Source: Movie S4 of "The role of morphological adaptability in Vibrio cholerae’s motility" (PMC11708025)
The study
The authors turn comma-shaped cells of the cholera bacterium (O1 El Tor strain N16961) into long, helical filamentous cells and compare how the two forms swim in media of different viscosity and at a boundary with mucin.

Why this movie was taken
It is part of the flow-chamber experiments, in which liquid bile and 5% mucin lie side by side to imitate the edge of intestinal mucus; a companion movie shows comma-shaped cells. Filamentous cells were induced with ampicillin and yeast extract in artificial sea water, and were put in the liquid side at the start of the experiment. Dark-field microscopy, 40x objective, no fluorescent marker: cells appear bright because they scatter light. Single panel: liquid on the left, mucin on the right, the border marked by a dashed yellow line. The camera recorded at 90 frames per second; the playback speed of this file is not stated and no clock is printed. Scale bar 10 µm.

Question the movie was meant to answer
How does a filamentous cell move when it is near the border between liquid and mucin?

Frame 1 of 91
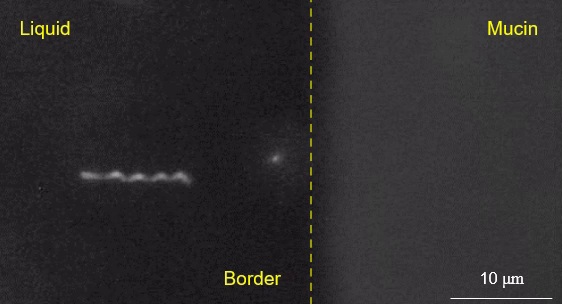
The system is a single *Vibrio cholerae* filament facing a model of the mucus edge. Ampicillin probably blocks septum formation while the wall keeps elongating, so the cell grows without dividing. In comma-shaped cells, other work shows that the periplasmic protein CrvA lowers wall insertion on one side and so bends the cell (PMC7695739). The same curvature continued along a filament would give a helix if the curved line also twists as the cell elongates. *V. cholerae* normally swims with one sheathed polar flagellum driven by a sodium-powered motor. The flagellum's torque makes the body counter-rotate, so a helical body could itself act as a corkscrew. Reversing the motor lets the cell back up. The experiment asks whether this body plan lets the filament enter mucin, whose polymer network raises viscosity and can obstruct a long cell, or whether it stays in the liquid.

At the start the filament lies wholly in the liquid, about 11 µm long with four to five turns roughly 2 µm apart, several times the length of a typical comma cell. Its long axis points almost straight at the border, with the nearer pole about 12 µm away. One frame cannot show whether it is swimming or which pole carries the flagellum, which is not resolved here. A small out-of-focus body near the border could be another cell or a particle.

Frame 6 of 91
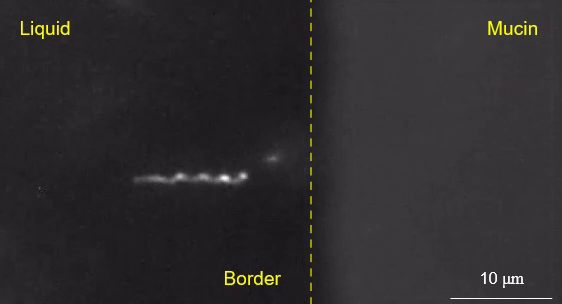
The filament is swimming actively toward the mucin, its nearer pole leading. It advances about 5.5 µm, half a body length, leaving that pole roughly 6 µm from the border. The faint body ahead barely moves, which argues against bulk flow carrying both, unless that body is stuck to the glass. Steps between frames lengthen from about 0.7 to 2 µm, but with playback timing unknown this may not be true acceleration.

As it advances, the leading tip swings from one side of the long axis to the other and the bright crests change position, while length and turn spacing hold. That fits a stiff helix rolling about its axis rather than a body that bends to swim. The roll is probably the counter-rotation to a flagellum pushing from the rear pole, though the flagellum is still unseen. Rolling could add some corkscrew thrust, but these frames cannot separate it from flagellar thrust. No contact with mucin has occurred.

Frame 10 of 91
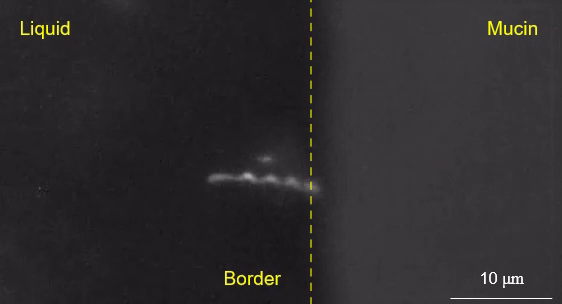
The filament has reached the border without visible braking, so its propulsion has not yet met resistance strong enough to stop it. It advances about 7 µm, carrying its leading pole roughly 1 µm past the marked line while most of the body remains in liquid. The last two steps exceed 2 µm each. The pole still lies in the dark transition before the brighter mucin, so it may not have met dense polymer.

The filament passes the faint body, which drifts slightly backward, further evidence against flow carrying both toward the mucin.

The crest pattern changes at first, as expected from rolling, then looks nearly fixed relative to the body over the last three frames. Rolling may have slowed, or the helix may be sampled at a similar phase each time. At 90 frames per second these steps would imply about 200 µm/s, implausibly fast, so the file probably skips frames and could hide turns. The front also deflects slightly and blurs, probably tilting out of focus; this need not be mucin bending it.

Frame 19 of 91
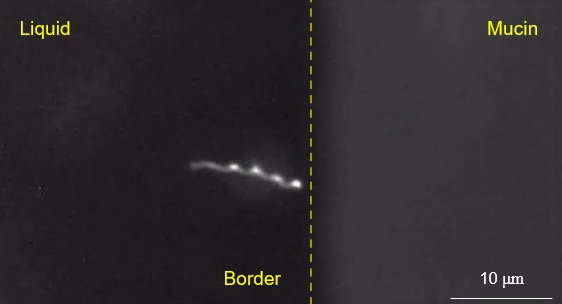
The filament probes the mucin and then backs out, most likely because its flagellar motor reverses. The leading pole reaches about 7 µm past the line, well inside the brighter mucin, with some 60% of the body across. It then retreats with the same pole still facing the mucin, ending about 1 µm short of the border. The body does not turn around, and its length is much the same before and after, so nothing suggests that it buckles; the turns inside the mucin are too blurred to follow.

Steps shorten to about 1.3–1.4 µm on the way in, which could reflect mucin drag, the speed fluctuations known in swimming *V. cholerae* (PMC8478464) or uneven frame timing. The withdrawal covers about 7.5–8 µm at roughly 1.3–1.8 µm per frame and continues into liquid, so mucin recoil or the neighbouring body's slight drift cannot account for it. If the flagellum is at the rear pole, it would now be pulling. In *V. cholerae*, CheY3 is the response regulator that switches flagellar rotation (PMC3774744); whether mucin, bile or chance triggered this switch is unknown. Body crests sharpen on exit, so the dimness during entry was probably defocus; the roll direction cannot be read.

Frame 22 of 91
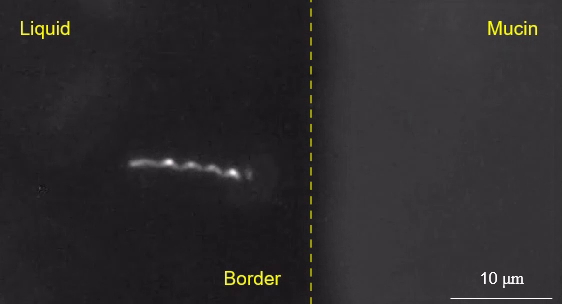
The filament keeps backing into the liquid, so the reversal has become a sustained run and not a brief recoil from the mucin. Both ends withdraw by a little over 6 µm, leaving the mucin-facing pole roughly 7 µm from the border. Its pace of about 1.5–2.6 µm per frame is at or above that of the exit, so active propulsion continues in open liquid.

The long axis swings only about 6°, and the filament does not turn around. In other work, *V. cholerae* turns from pushing to pulling by a near-straight reversal and keeps its large reorientation, the roughly 90° flick, for the switch back to forward swimming (PMC8478464). A nearly straight retreat therefore fits a motor still held in reverse.

The crest pattern changes along the body at the first step while turn spacing holds, consistent with continued rolling of a stiff helix, though its handedness and direction cannot be read. A dim spot now appears just beyond the mucin-facing end. It is probably the small neighbouring body, uncovered as the filament slides away.

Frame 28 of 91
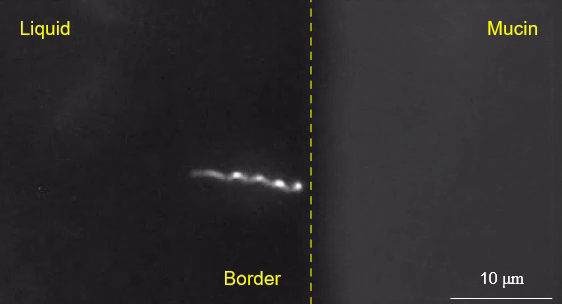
The filament switches back to forward swimming and returns to the mucin edge, so its first retreat was temporary. It backs up another 1.5 µm, stalls about 8.5 µm from the border, then advances nearly 8 µm at about 1.6–2.4 µm per frame. The same pole leads and ends about 1 µm short of the line. A second motor reversal explains this best.

At the switch the rear pole swings sideways by about 1 µm and the mucin-facing pole by about half as much the other way, tilting the axis about 8°, most of which is lost on the way back. This weakly hints that the unseen flagellum sits at the rear. A backward-to-forward switch is where *V. cholerae* usually flicks by about 90° (PMC8478464), so such a small turn is unusual; the long body's high rotational drag may limit it, and the cell retraces its path. The leading tip and crests keep changing at constant spacing, consistent with rolling.

The dim spot stays almost where it was while the filament backs away from it, which confirms a separate body.

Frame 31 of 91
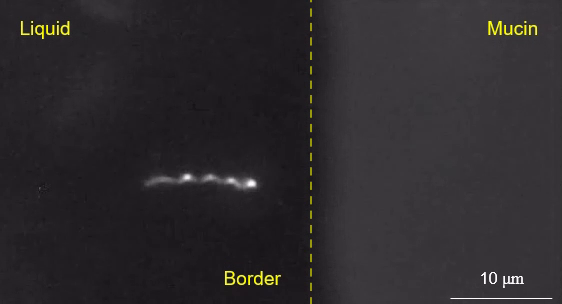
The filament reverses a second time at the mucin edge and swims backward into the liquid, so it is now shuttling toward and away from the border without turning around. The mucin-facing pole withdraws about 4.5 µm to roughly 5.3 µm from the line. The first step, about 1.3 µm, is shorter than the next two (about 1.5–2 µm), as expected if the motor switched within it.

In the first approach the tip entered the mucin, but here no frame shows it crossing the line. Pushing into dense mucin is therefore probably not required for reversal. Chance switching, or a response to diffusing bile or mucin components, could explain it; a brief contact between file frames cannot be excluded.

During the retreat the rear pole shifts sideways by about 0.7 µm and the axis rotates by about 6°. Because this swing accompanies a forward-to-backward switch, it weakens my earlier suggestion of a flick; steering or wobble at that pole fits both switches. Crests keep changing at constant spacing, consistent with rolling.

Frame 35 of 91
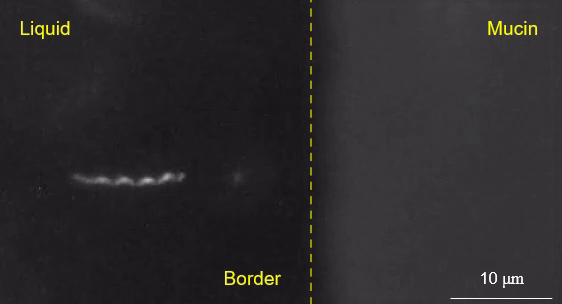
The filament holds its second reversal and keeps backing away, now to a point farther from the border than the first retreat reached. Both ends withdraw another 7 µm or so, leaving the mucin-facing pole about 12.5 µm out, close to where it began. The run itself, about 12 µm so far, is not yet longer than the first retreat, which began inside the mucin and covered about 16 µm. The axis barely turns, and the faint body stays almost in place once uncovered, so active swimming, probably with the motor still reversed, explains the retreat better than flow.

The crest pattern is nearly fixed on the body for three frames, flips across the long axis, then holds again. The flip coincides with the longest step, about 2.3 µm against 1.5–1.8 µm. A paused roll seems unlikely during steady swimming. More probably, the body rolls close to a whole number of turns per file frame, and a longer time gap catches it about half a turn out of phase. Unchanged length and spacing support a rigid helix, but its roll rate and corkscrew thrust remain unmeasured.

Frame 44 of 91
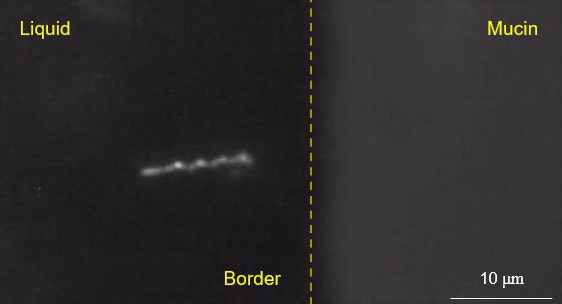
The filament ends its second retreat and swims back toward the mucin, most likely through another motor reversal. It first backs up another 4 µm, nearly stalls with its mucin-facing pole about 17 µm from the border, then advances about 11 µm at roughly 1.2–3 µm per frame, and has not reached the border by the end. The first retreat turned nearer the border, at about 8.5 µm, but it had started deeper; both retreats covered about 16 µm. The switch back needs no mucin contact. Chance switching fits, though chemical sensing remains possible.

The switch also steers the cell slightly. Its axis tilts by about 10° over three frames as the two poles swing in opposite directions, and the cell then swims along this new axis, its front offset about 2 µm from the earlier path. The nearly stationary neighbouring body argues against flow. This is far less than the roughly 90° flick usual for *V. cholerae* at this switch (PMC8478464); a weak flick limited by the long body's rotational drag is possible. Both poles moved here, so the swing cannot show which one carries the flagellum.

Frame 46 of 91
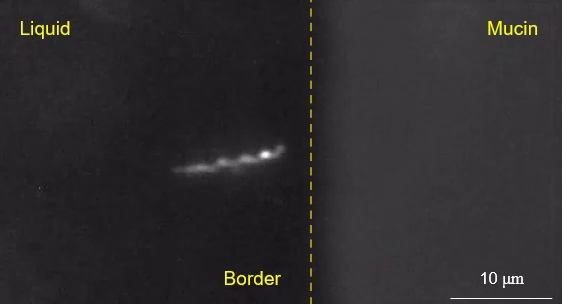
The filament keeps swimming toward the mucin, extending its third approach with no new reversal. Both ends advance about 3.5 µm in two similar steps of roughly 1.7–1.8 µm, leaving the leading pole about 2.5 µm from the border. The neighbouring body stays almost in place as the filament passes, so flagellar propulsion explains the motion better than flow. The steady pace gives no sign of extra drag in the liquid this close to the mucin.

The leading tip swings sideways, while the crests shift along the body at an unchanged spacing of about 2.2 µm, again fitting a rolling rigid helix. The crests fall at nearly the same positions in the surrounding liquid, as an ideal corkscrew's would, and the earlier approaches behave the same way. Crests instead slid through the liquid when the cell backed up. Because each step here is about four-fifths of a turn spacing, sampling coincidence could still contribute, and the pattern does not show that rolling drives the cell. The small tilt at the end could be tip wobble rather than steering, and the dimmer rear has probably drifted out of focus.

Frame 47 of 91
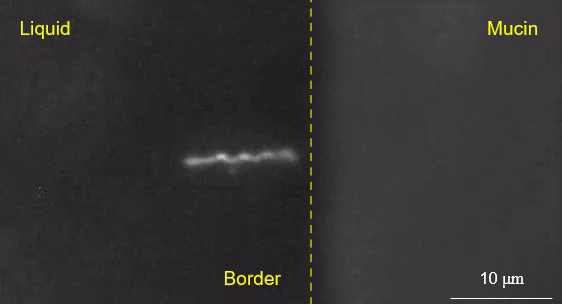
The filament is still swimming toward the mucin, but this step is shorter and its axis swings. Both ends advance about 1.2 µm, against 1.5–1.7 µm before, leaving the leading pole about 1.3 µm from the border. The cell is still in liquid, so contact with dense mucin is unlikely to be slowing it. A reversal beginning or uneven frame sampling could explain the short step.

The axis turns about 8° around mid-body, the two poles moving in opposite directions, while the front loses focus and the rear regains it. A rigid body tilting as a whole, probably wobbling under off-axis flagellar thrust, fits better than bending, though steering remains possible.

The crests again stay almost fixed in the liquid although the cell advanced only about half a turn spacing. That weakens my suggestion that steps near one turn spacing explain this. It fits a corkscrew-like roll, but two intervals cannot exclude sampling coincidence or show that rolling supplies thrust.

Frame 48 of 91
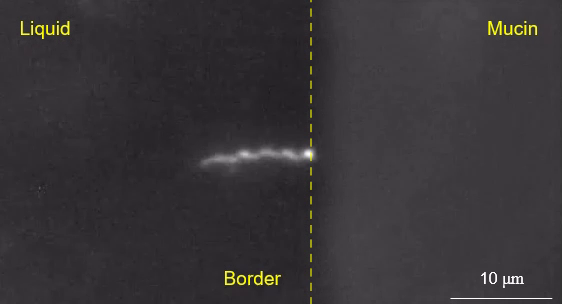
The filament completes its third approach: its leading pole reaches the border and crosses it by about 0.4 µm, still in the dark transition before the brighter mucin. Both ends advance about 1.7 µm at unchanged body length, so the shorter previous step was not the start of a reversal; uneven frame sampling is likelier. The faint neighbouring body stays in place as the filament slides past, again pointing to flagellar propulsion. The tip shows no sign of compression or slowing at first contact.

The front returns to focus while the rear dims, reversing the last change with little further turning in the plane. A rigid body wobbling as it rolls fits this better than steering.

For a third interval the crests stay nearly fixed in the liquid while the body moves through them by about three-quarters of a turn spacing. Holding over unequal steps makes sampling coincidence less likely and favours roll coupled to advance, as in a corkscrew. Whole unseen turns between frames remain possible, and coupling alone does not show that the body supplies thrust.

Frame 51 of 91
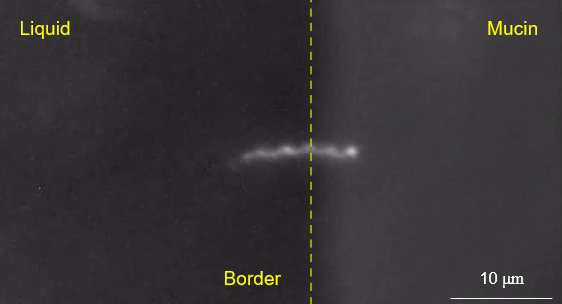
The filament swims on into the mucin edge without reversing, so its motor is probably still turning in the forward direction. The leading pole reaches about 4.7 µm past the border, inside the brighter mucin, with roughly 40% of the body across. Successive advances are about 1.2, 1.1 and 1.9 µm. The longest comes last, so there is no clear sign of mucin braking, although uneven frame timing could hide it. Length and turn spacing hold, with no buckling. The front swings sideways, then realigns, which again fits wobble and not steering.

The crests remain almost fixed in the surroundings for three more unequal steps, as the neighbouring body does, and new crests appear across the border at the same spacing. After about two turn spacings of travel, the tip looks much as it did at the start. This strengthens the case that the body rolls about once per turn spacing, like a screw with little slip. Whether the helix adds thrust to the unseen flagellum is still unresolved.

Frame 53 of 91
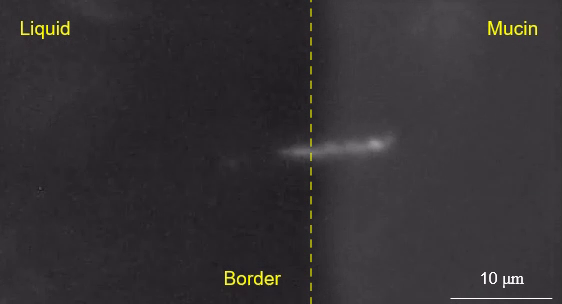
The filament pushes deeper into the mucin than on any earlier approach, with no reversal yet and no visible braking. The leading pole reaches about 8.3 µm past the border, beyond the roughly 7 µm at which it first turned back, and nearly three-quarters of the body is now across. Reaching that depth therefore does not by itself force a reversal. Both ends advance about 3.6 µm, in steps of roughly 1.2 and then 2.5 µm. Uneven frame timing prevents reading this as acceleration, but the mucin here, perhaps diluted by mixing at the edge, clearly does not stall the motor.

Body length holds at about 11.5 µm, so the filament enters without buckling. Its axis tilts about 5° and largely keeps that tilt, which could be wobble or slight steering.

In the first step the crests again stay almost fixed in the surroundings, now on both sides of the border, supporting roll coupled to advance within the mucin edge. The body then blurs, probably by leaving focus, so crest tracking becomes uncertain.

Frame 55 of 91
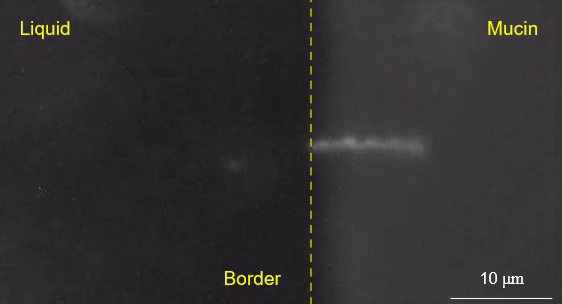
The filament has now carried essentially its whole visible body across the border, in a continued forward run with no reversal. Both ends advance about 3 µm, in steps of roughly 1.3 and 1.6 µm like those in liquid. The leading pole reaches about 11 µm past the line, while the rear pole is just at it. Length holds near 11 µm, so mucin neither buckles nor visibly brakes the body, though uneven frame timing limits any speed comparison. If the flagellum is at the rear, it would still trail into liquid or dilute mucin, so its thrust in dense polymer remains untested.

As focus improves, crests recover their spacing and stay within about 0.3 µm of the same places in the mucin. This extends the low-slip, screw-like roll into the brighter region, without proving that the helix supplies thrust.

The recent tilt disappears, mostly because the rear pole swings sideways by about 1 µm while the front hardly moves across, which favours wobble over lasting steering.

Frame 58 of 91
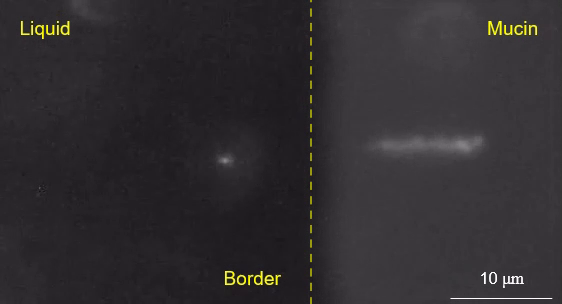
The filament is now swimming wholly within the mucin edge, still without reversing, and its rear pole is about 5.5–6 µm past the border. The leading pole reaches about 17 µm, in steps of roughly 2.1, 1.6 and 2.1 µm that match the faster ones in liquid. Body length holds, the axis stays nearly straight and the neighbouring body drifts slightly the opposite way, so active propulsion explains the advance better than flow. A rear flagellum, typically several micrometres long in *V. cholerae*, would now also lie mostly inside the border. Thrust therefore probably persists in this mucin, although its local concentration is unknown.

The leading tip switches sides during the shorter middle step, consistent with rolling. The other two steps are each close to one turn spacing, so crests fall near earlier places and also keep their positions on the body. These steps cannot separate screw-like rolling from sampling coincidence, and blur limits the middle one. The rear is probably dimmer because it is tilting out of focus.

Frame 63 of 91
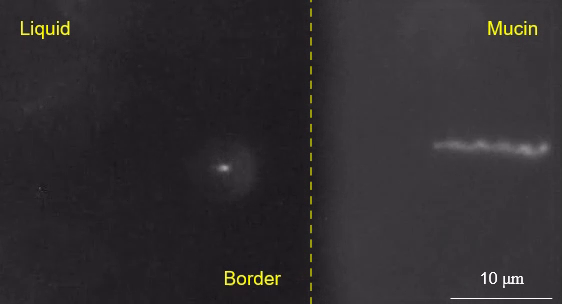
The filament keeps swimming forward through the mucin, making this by far its longest unreversed run: about 40 µm since it turned 17 µm outside the border. The leading pole now lies roughly 24 µm past the border and the rear pole about 12 µm, far enough that a rear flagellum of normal length would also be inside the mucin. Thrust there is therefore sufficient, although local polymer concentration remains unknown.

Progress is uneven: about 0.9 µm, almost none, then 1.9, 1.7 and 2.1 µm. During the near-stop the crest pattern freezes too, while the neighbouring body still shifts and flickers. Swimming and rolling therefore seem to pause together. A short motor pause fits, since temporary slowing during runs is known in *V. cholerae* (PMC8478464); momentary snagging in mucin, or two quick switches between frames, could look the same. The later steps match those in liquid, so the halt does not last.

The axis tilts about 6°, then mostly realigns, favouring wobble over steering. The tip changes shape as it advances, consistent with rolling, but steps near one turn spacing again leave screw-like coupling untested. The neighbouring body drifts only about 0.8 µm, mainly parallel to the border, so flow does not explain the advance.

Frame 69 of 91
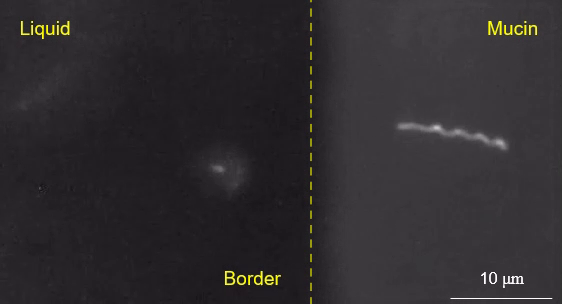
The filament reverses deep inside the mucin and backs toward the liquid, probably by another motor reversal. It first advances about 0.9 and 1.9 µm, carrying its rear pole to roughly 15 µm past the border; from body length, its leading pole, briefly out of view, reached about 26 µm. A backward step of 0.3 µm follows, then about 1.9, 1.6 and 2.6 µm. With both poles inside the mucin, the cell can evidently switch and generate thrust both ways there, and it does not need the border or liquid to reverse. The trigger remains unknown.

The axis tilts from about 2° to 11°, beginning before the switch, and the cell retreats roughly along the new line. Unlike the earlier transient wobbles, this tilt redirects the path, though only slightly.

The sharpened crests keep their spacing but stay within about 0.6 µm of the same places on the body despite unequal backward steps. That weakens the case for a low-slip screw during this retreat, although roll between frames is unseen.

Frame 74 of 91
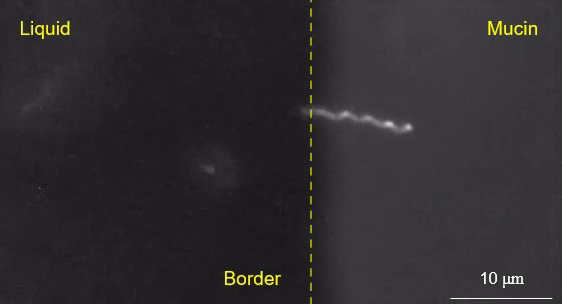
The filament keeps backing out of the mucin, so its third reversal has become a sustained run of about 16 µm, similar to its two earlier retreats. Both ends withdraw about 9.4 µm. The liquid-facing pole emerges roughly 1 µm beyond the border, while the opposite pole remains about 10 µm inside. The neighbouring body drifts the same way by only about 0.7 µm, so flow cannot explain the retreat. Body length holds, and the axis swings from about 11° to 4° and back to 9°, favouring wobble over steering.

Steps of about 1.5–1.6 µm leave the crests fixed on the body, whereas steps of 2.2 and 2.6 µm shift them by roughly half a turn spacing, the second restoring the earlier pattern. As in the liquid retreat, rolling probably completes nearly whole turns per regular interval, and longer time gaps expose another phase. The filament therefore probably still rolls in mucin, but its roll rate and slip remain unresolved. An unseen flagellum at the liquid-facing pole would now be pulling, partly from the liquid.

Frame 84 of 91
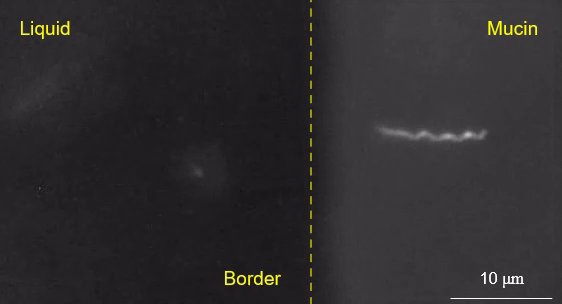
The filament switches direction for the sixth time before fully leaving the mucin, then swims back in, most likely because its motor returns to forward rotation. It first backs out another 4 µm or so and nearly stalls with about 5 µm of its body in liquid and the mucin-facing pole still about 6 µm inside. It then advances about 11–12 µm, averaging about 1.6 µm per frame as in liquid, until both poles are again inside. The neighbouring body drifts slightly the opposite way, so flow cannot carry the cell in. Earlier backward runs ended in liquid and this one ended astride the border, so switching is not tied to one location; chance or chemical sensing could explain it.

The axis wobbles between about 10° and 2° without turning the cell around, again without the large flick usual at this switch in *V. cholerae* (PMC8478464). During re-entry the tip changes sides while crests shift by less than about 0.3 µm per step in the surroundings despite unequal displacements, adding up to a small backward creep of under 1 µm. This again favours screw-like, low-slip rolling in forward swimming, though hidden whole turns remain possible and the helix's thrust is unmeasured.

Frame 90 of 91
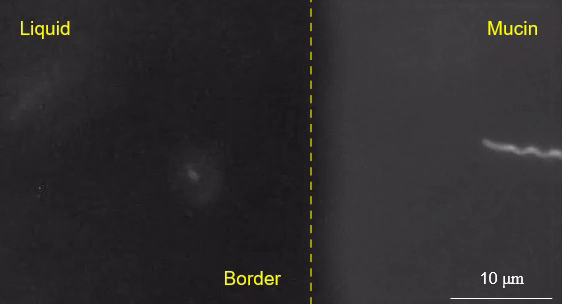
The filament swims forward through the mucin without reversing and reaches its deepest recorded position. Its rear pole advances about 10.4 µm to 17 µm past the border, beyond the earlier 15 µm; from body length, the leading pole, now out of view, would be near 28 µm. Steps of about 1.3–2.1 µm resemble those in liquid, while the neighbouring body drifts slightly the opposite way. The flagellar motor therefore probably sustains thrust here, although local mucin concentration is unknown.

The crests keep nearly the same lattice in the surroundings through unequal steps. The body looks different for two frames, then regains its earlier shape after about 4.4 µm, or two turn spacings, strengthening the case for low-slip, screw-like rolling. The body's slight bow also flips and returns, so some tilt I called wobble may be a gently bowed, rigid cell rolling; bending remains possible.

Overall, the filament crosses the border repeatedly in both directions by reversing, without turning around. Whether its helix adds thrust remains unresolved.

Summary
An ampicillin-induced *V. cholerae* filament, about 11 µm long with turns about 2.2 µm apart, swims as a nearly rigid helix. Its unseen polar flagellum probably drives it, with the body rolling in response; motor reversals best explain the back-and-forth runs. Times are frame numbers because playback speed is unknown.

The filament swims from liquid to the border (frames 1–10), enters mucin by about 7 µm, then backs out (10–22). It returns to the edge by frame 28, retreats without visibly crossing, and switches forward again between frames 35 and 44. Its third approach carries the whole visible body across by about frame 55 and its leading pole to about 26 µm deep. It reverses there (63–69), withdraws until astride the border, then re-enters (74–84), reaching an estimated 28 µm by frame 90.

That makes six direction switches in all. The same pole faces the mucin throughout, and the body shows no buckling. Forward steps average about 1.7 µm per frame both in liquid and in mucin, so there is no lasting braking, only one brief halt inside the mucin (59–60).

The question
The filament moves back and forth almost along its long axis, reversing without turning around, and crosses the border repeatedly in both directions. It switches in liquid (between frames 22 and 28, and 35 and 44), at the edge (28–31), with its front (10–19) or whole body (63–69) in mucin, and astride the border (74–84). Frames 48–63 show sustained entry, and frame 90 the deepest position. The border is therefore not a barrier to this cell. In the companion movie, comma-shaped cells crowd on the liquid side and none is seen swimming past the border.

The movie answers how it moves partly: the path is clear, but the flagellum, roll rate, true speed and local mucin concentration are not. In other work, 1.2% mucin slowed comma-shaped *V. cholerae* from about 94 to 57 µm/s (PMC8478464), so the unchanged pace here may mean dilute mucin near the edge. One cell cannot establish typical behaviour or a general advantage over comma-shaped cells.

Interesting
1. In all forward runs the crests stay nearly fixed in the surroundings, as if the body advances one turn spacing per roll. In backward runs they slide through the surroundings. A rigid swimmer in viscous fluid should retrace the same roll per advance when its motor reverses, so the flagellum may change shape or angle between pushing and pulling. Confidence is high that the directions differ, low for the cause, because whole turns between frames may be hidden. Original 90-frame-per-second or faster recordings, with a labelled flagellum, could measure roll per advance; comparison with straight filaments could test helix thrust.

2. No switch produces a large reorientation; swings stay near 10° or less. Comma-shaped *V. cholerae* usually flicks by about 90° when it returns to forward swimming, in buffer and in mucin (PMC8478464), yet none of the three such switches here does so. Long bodies may resist flicks, making reversal the way out of mucin. Confidence is high for this cell, low for the cause. Turning angles could be compared across cell lengths, with flagella labelled.

3. Three backward runs span roughly 16–20 µm, whereas the two complete forward runs are about 8 and 43 µm. In comma-shaped cells, forward runs last about 3.6 times longer than backward runs (PMC8478464), so switching may be regulated differently by direction here too. Confidence is low: there are few runs and the first and last are truncated. Many tracked cells, with *cheY3* mutants and uniform bile or mucin, could test chance against chemical sensing.

